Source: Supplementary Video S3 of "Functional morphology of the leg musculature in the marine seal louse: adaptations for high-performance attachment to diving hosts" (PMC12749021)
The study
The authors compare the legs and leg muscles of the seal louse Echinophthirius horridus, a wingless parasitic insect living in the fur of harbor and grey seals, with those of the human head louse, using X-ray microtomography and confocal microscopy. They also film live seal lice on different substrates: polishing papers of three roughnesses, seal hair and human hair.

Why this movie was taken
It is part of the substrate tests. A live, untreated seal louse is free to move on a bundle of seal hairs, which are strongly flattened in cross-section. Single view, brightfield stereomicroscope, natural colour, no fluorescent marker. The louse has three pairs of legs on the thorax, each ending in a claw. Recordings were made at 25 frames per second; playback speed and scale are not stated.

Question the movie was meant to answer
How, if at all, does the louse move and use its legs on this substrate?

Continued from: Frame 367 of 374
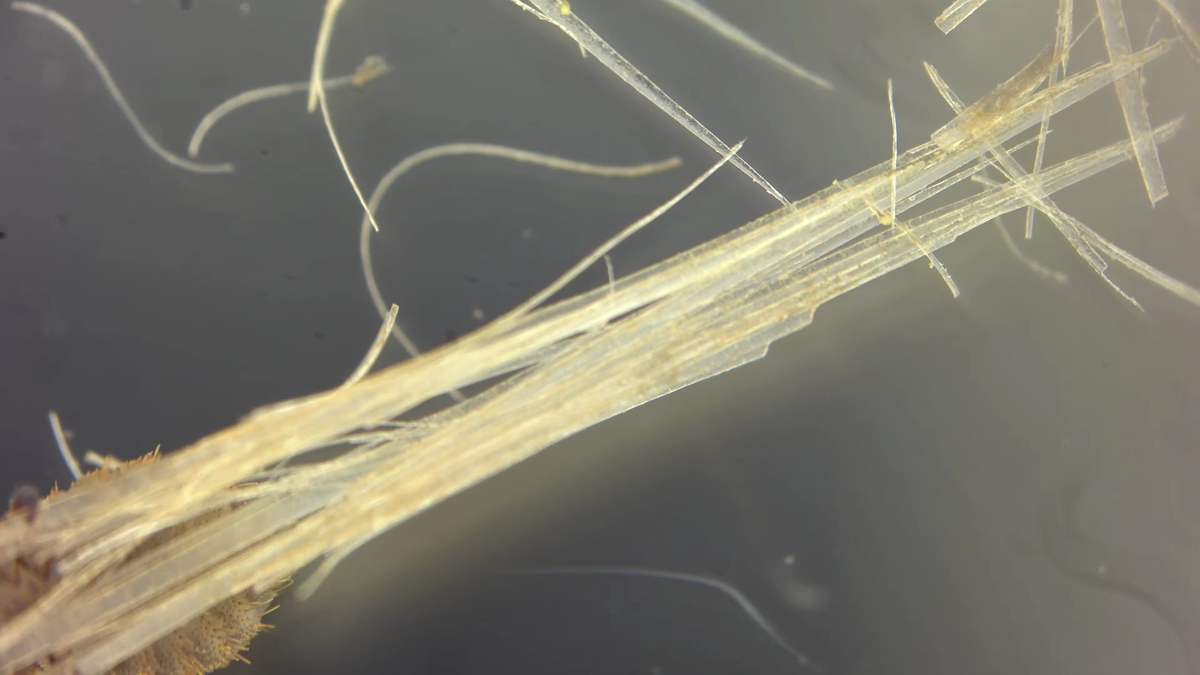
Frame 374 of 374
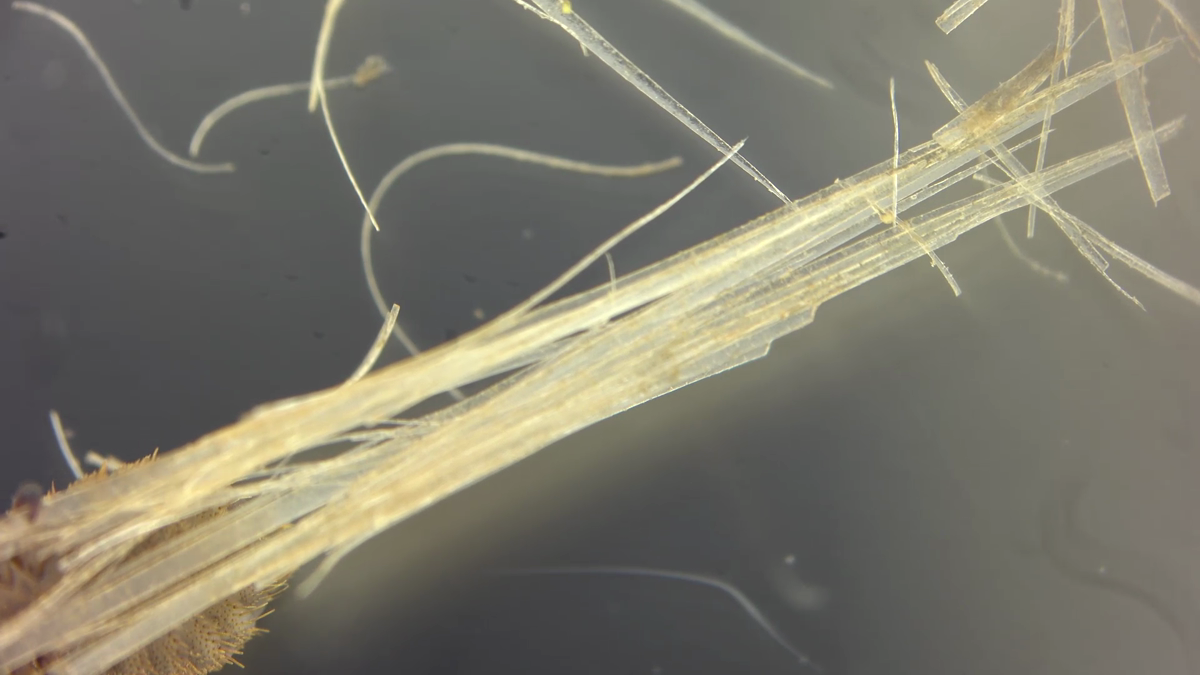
The louse creeps headward only slightly after releasing its far hindleg. The strands finish their recoil within the first frame or so and then stay put, so the hair is now at rest. Against them the rear edge of the abdomen draws away from the loose hair beside it by a small amount, mostly in the first few frames, and then nearly stops. The near edge of the abdomen neither sinks further nor bulges back.

The near hindleg stays close to its place, probably holding. The far hindleg claw does not return to its old spot or land elsewhere in view, so it has probably taken a hold farther ahead, beyond the frame. The other legs are out of view.

Overall, the louse walks steadily along flattened seal hair, hooking its claws over strand edges and changing one hold at a time on each flank while the others carry the body. The order on a flank is not fixed: it runs back to front at the start and end and fore-mid-hind for much of the time between. Claw closure and muscle action remain inferred.

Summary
The seal louse walks by turning six clamps on and off. Hooked claws hold the strand edges while legs swing forward, one at a time on each flank; the planted legs tow a largely passive abdomen. Times assume real-time playback, which is not confirmed.

At the start, the louse straddles the bundle on the side away from the camera with one foreleg raised, and is already walking head-first. On the near flank the first steps run back to front (to about 2 s). From about 2.5 to 10 s they repeat fore-mid-hind, and from about 11 s they again run hind-mid-fore. A leg's steps are mostly about 26 to 51 frames apart (1 to 2 s); the slowest cycles, at about 5–8.5 s, include a two-stage foreleg reach and a hind claw that shuffles forward with a loose hair. On the far side, midleg and foreleg renew their holds and the hindleg closes up (about 11–13 s). Near 14.6 s the far hindleg lets go and the loaded strands spring back. Claw flexion and muscle action are inferred from sucking lice generally.

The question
The louse moves readily on seal hair. It advances along the strands throughout, hooking its claws over their edges. Frames 48–101 show planted claws and swings best; frames 194–216 and 242–250 show swings overlapping across the body; frames 276–321 show the far legs; frames 356–368 show a clamp loading and releasing. In frame 1 most of the exposed abdomen is on the near flank, but by frames 115 and 260 it shows on both sides.

The movie answers clearly that it moves, and how it uses its legs only partly. Claw closure, the far foreleg's full timing and some slips are hidden, and there is no scale for speed.

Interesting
1. Step order on a flank changes, but a near foreleg step falls within about four frames of a step by the opposite leg taken as the midleg in eight of ten cases. Insects usually step back to front on each side, and a leg may lift when the one behind it takes load (PMC5740276). The louse may keep diagonal pairs together and let order on a flank drift. Confidence is moderate for the pairing and low for the cause. Filming through a clear support from two sides would test it.

2. The foreleg sometimes pauses or swings slowly before hooking an edge (frames 128–139; a far foreleg, frames 282–296). It may search by touch, as suggested for the slender first legs of related lice (PMC10770372), or wait for opposite legs that step at the same time. Confidence is low. Strands with controlled edge spacing, or ablation of leg sensilla, would test this.

3. The hair bundle bends under a planted far hind claw and recoils within a frame when that claw goes (frames 356–368), and a loose hair is dragged along with a near hind claw (by frame 200). Loose or bending hair may waste stroke, so the louse may need several clamps closed to advance. Confidence is moderate for the recoil and low for the cost. Comparing step length and slip on tight and slack bundles would test it.

